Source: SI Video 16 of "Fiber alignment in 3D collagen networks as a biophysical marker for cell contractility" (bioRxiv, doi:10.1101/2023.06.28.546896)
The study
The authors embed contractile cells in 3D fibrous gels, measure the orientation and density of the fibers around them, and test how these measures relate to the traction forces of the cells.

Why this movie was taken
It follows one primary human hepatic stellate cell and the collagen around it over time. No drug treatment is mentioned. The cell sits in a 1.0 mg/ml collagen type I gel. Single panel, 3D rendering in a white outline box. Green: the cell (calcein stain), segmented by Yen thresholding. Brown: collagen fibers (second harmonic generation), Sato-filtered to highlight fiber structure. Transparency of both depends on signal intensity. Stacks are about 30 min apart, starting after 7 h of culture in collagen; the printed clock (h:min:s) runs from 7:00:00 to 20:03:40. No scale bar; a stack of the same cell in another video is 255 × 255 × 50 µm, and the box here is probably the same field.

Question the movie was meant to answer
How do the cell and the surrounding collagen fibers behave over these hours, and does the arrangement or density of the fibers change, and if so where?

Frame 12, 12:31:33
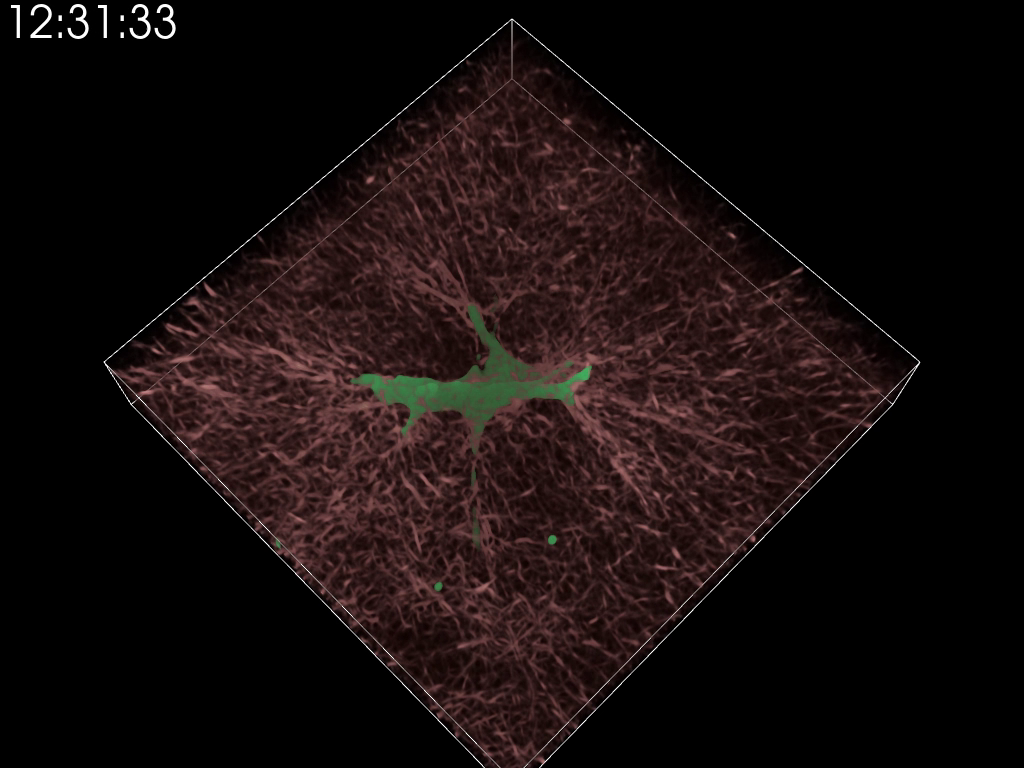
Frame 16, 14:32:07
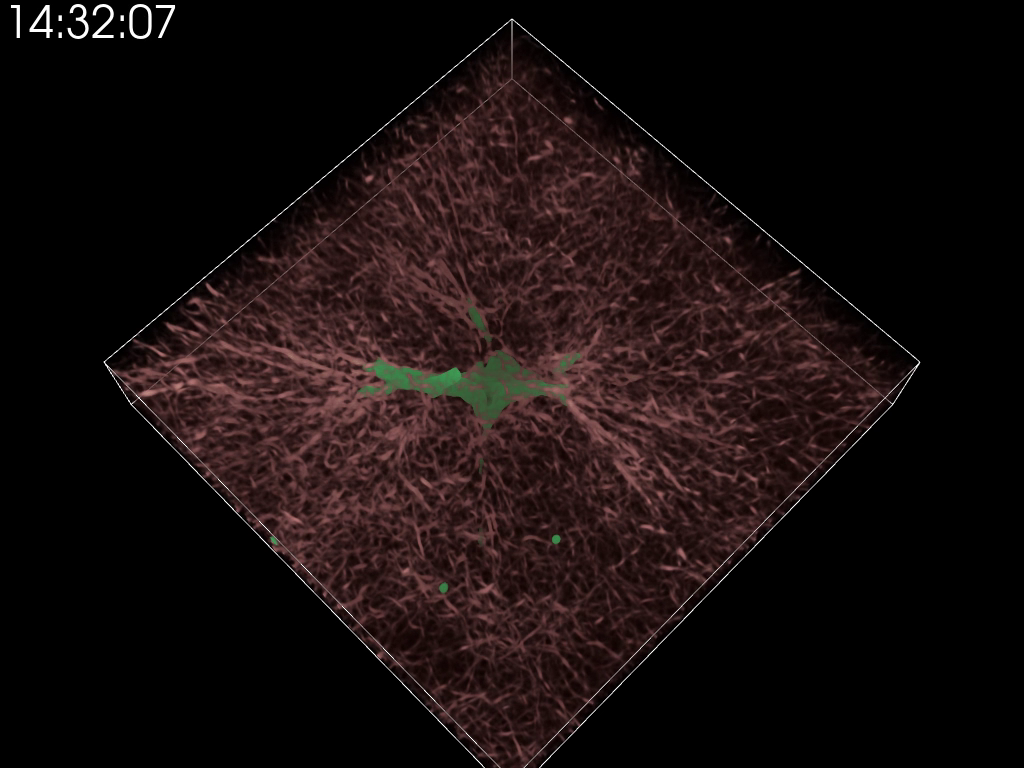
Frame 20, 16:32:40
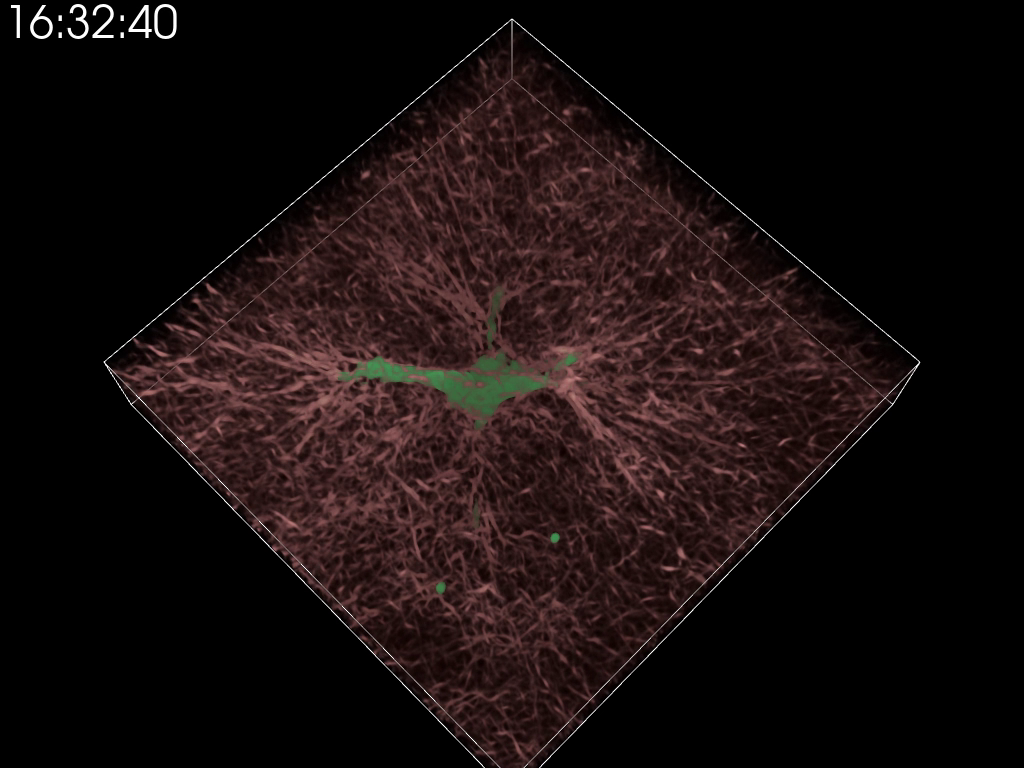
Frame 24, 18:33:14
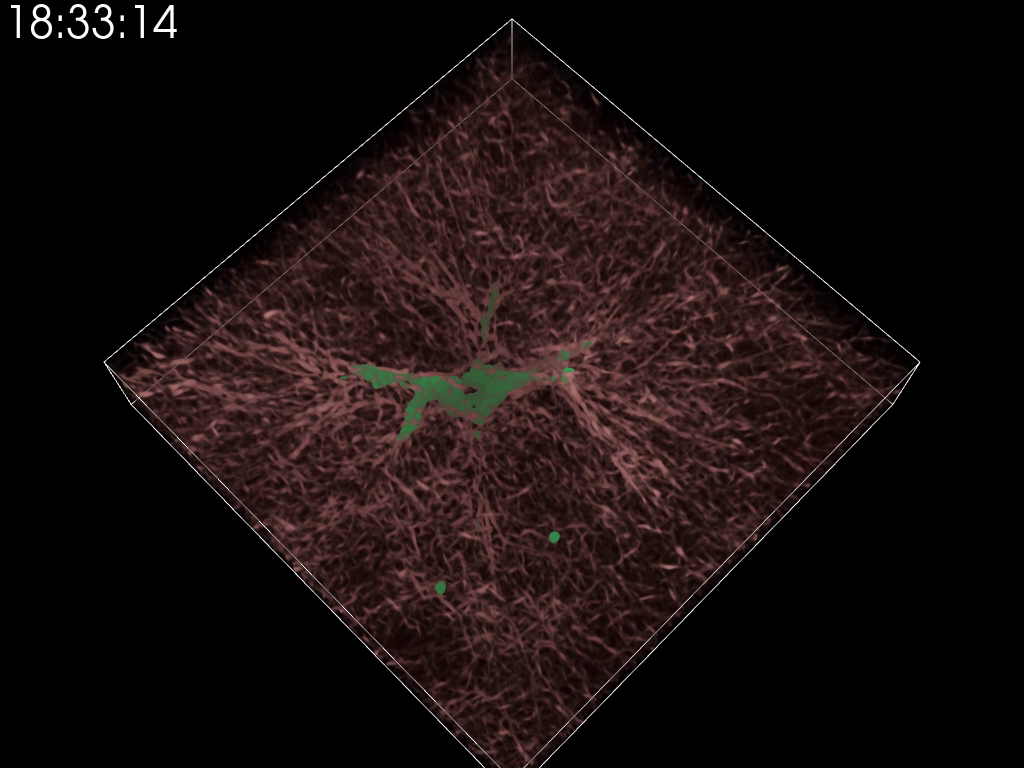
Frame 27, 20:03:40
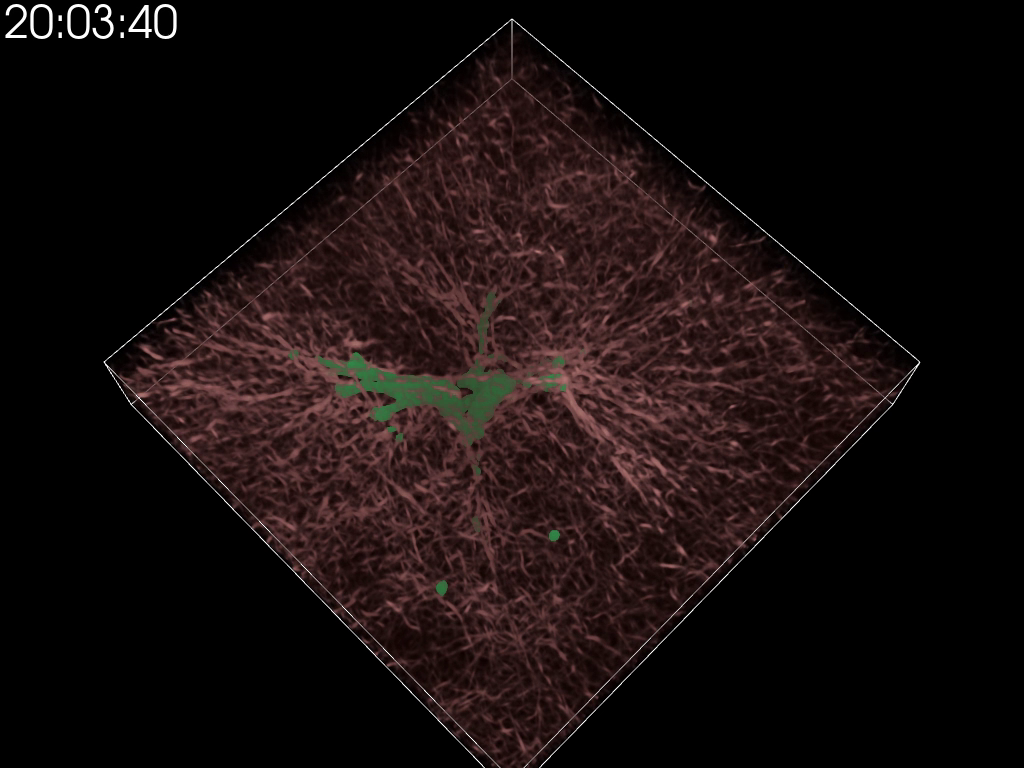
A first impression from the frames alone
A lost process regrows to almost the same end point about five hours later. Seen: a short process disappears around 13:00, none is visible for hours, and a thin one at 18:03 ends almost where the earlier one did. It thickens without lengthening and has largely withdrawn by 20:03. This site also hosted a stubby arm at 7:00, so it may be used three times. Inference: collagen shaped by the first use may guide later protrusion, a memory held in the matrix. Thickening at fixed length suggests a thin explorer followed by cytoplasmic filling.

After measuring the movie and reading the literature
A retracted cell arm returns near old spot
In one liver stellate cell, one short arm vanished for about five hours and a new one then ended, in projection, within about 1 to 3 micrometres of the old tip, but fibers at that spot were no better aligned than elsewhere around the cell just before, so a memory held in the collagen is not shown.

First, what could not be tested: whether collagen at a former site draws a new arm needs many cells and cut fibers. Here there is one return, of one arm, in one cell, and the one alignment test that could be run just before regrowth came out against the idea.

Seen. A stellate cell in soft collagen keeps its body in place while its arms come and go. A short lower-left arm ended at (403-407, 433-437) in frames 10-12, was absent in frames 13-22, and a new one ended at (406,435) in frame 23, staying within about 8 px while it thickened, then broke up by frame 27. In the gel's own frame the miss is about 2-3 µm in projection (my arithmetic). Depth is unknown.

The rendering's segmentation is unreliable: green area drops fourfold for one frame at 13:01. Video 18, a maximum projection of the same cell, confirms the loss: ridge contrast 32-74 grey levels from 10:31 to 12:31, then 4-7 to 17:02. The remainder is small but steady, 2-4 after collagen correction and above most control sectors, so a very faint thread is not excluded. Video 18 ends before the regrowth. A third use at 7:00 is not shown; the stub thins but by eye never disappears.

Cause, inferred. Radial fiber order at the old tip ranked only at the 15th-55th percentile around the cell in frames 16-22. For guidance: fibers there were bright (72nd-89th percentile), mid-path order was above the median in frames 18-22, and in Video 18 coherence was 0.33-0.41 after the loss. Against: armless patches reach 0.38, and coherence was lowest, 0.09-0.12, while the first arm was last present. An arm confined to that side would land within 6 px by chance about 8% of the time, and the match was picked afterwards. A persistent branch region of the cell is the simplest account.

The paper's text, Fig. 2, Fig. 5 and SI Figs 1, 3 and 7 do not show the event. SI Fig. 7 shows remodelling that outlasts force, so a lasting track is possible. The nearest paper opened, PMC8956187, shows that single tumour cells reinforce their own guidance by aligning fibers; on-the-spot protrusion and retraction is known for fibroblasts (PMC2764386). What is left as new is a single anecdote. Verdict: a real event, cause unknown, low interest without raw calcein to 20:03 and many cells.

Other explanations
1. Collagen shaped by the first arm guides the second (memory), about 18%. The tests it needs (many cells, cutting the fibers) cannot be run here, and the ring test that could be run came out against alignment at the tip. For: bright collagen at the site and mid-path order above the ring median in frames 18-22. In Video 18 structure-tensor coherence at the old tip is 0.33-0.41 in the five sampled frames 14-21, against 0.10-0.32 far away and 0.12-0.30 up-right. Against: other armless patches reach 0.33 and 0.38; coherence was lowest (0.09-0.12) while the arm was last there (frames 11-12) and was 0.51 at frame 3. The downward arm keeps a bundle but does not refill by 20:03 (a weak counterexample, as green fragments remain on it).
2. Thread below detection that refills, about 12%. For: faint steady residual ridge at the site. Against: it is at most about a tenth of the arm's usual contrast and mostly matches collagen; 17:02-18:03 is not covered.
3. Rendering artefact, about 2%: excluded for the loss by Video 18; unlikely for a regrowth spanning five frames and changing shape.
'Thin explorer then cytoplasmic filling' is untested: depth, overlying fibers and the per-stack threshold could also change apparent width.

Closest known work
PMC8956187 (passages read) is nearest: single HT-1080 cells in collagen align fibers and so guide their own migration, tested by comparing native with crosslinked gels. Same: self-made fiber cues, single cells, collagen. Different: persistence of whole-cell migration, no lost and regrown arm in the passages read. PMC2764386 (passages read): non-migrating fibroblasts in 3D collagen extend and retract protrusions 'on the spot'; same cycling, site reuse not in the passages read. PMC4589685 (passages read): fiber topography guides HT-1080 protrusion direction; population statistics. PMC8257581 (passages read): MDCK cells return over deposited footprints on 1D/2D patterns; whole-cell path memory. PMC13365295 (passages read): simulated plastic remodelling with cell feedback over retraction cycles. PMC5662575 (opening only): contact guidance at single protrusions. Left as new: only one anecdotal return of one arm, without evidence for its cause.

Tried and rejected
Threshold artefact for the loss (rejected by Video 18). Third use (not shown; continuity is by eye only). First drift patches were corrupted by the fixed box lines and replaced by local correlation with a passed control. Recoil between Video 18 frames 13 and 14: site patches moved (0.9,-6.1) and (1.5,-6.9) px, far patches -1.0 to -3.0 vertically; the excess of about 3-4 px (0.7-0.8 µm) is mostly across the arm, so recoil is possible but not claimed. At regrowth the tip patch moved (-2.1,-1.3) and (-2.8,0.3) px, similar to drift in places and not toward the cell. The alignment patches of a check are fixed while the gel drifts. Blue-minus-red score was noisier than plain blue. A check and part of a check failed and were rerun.

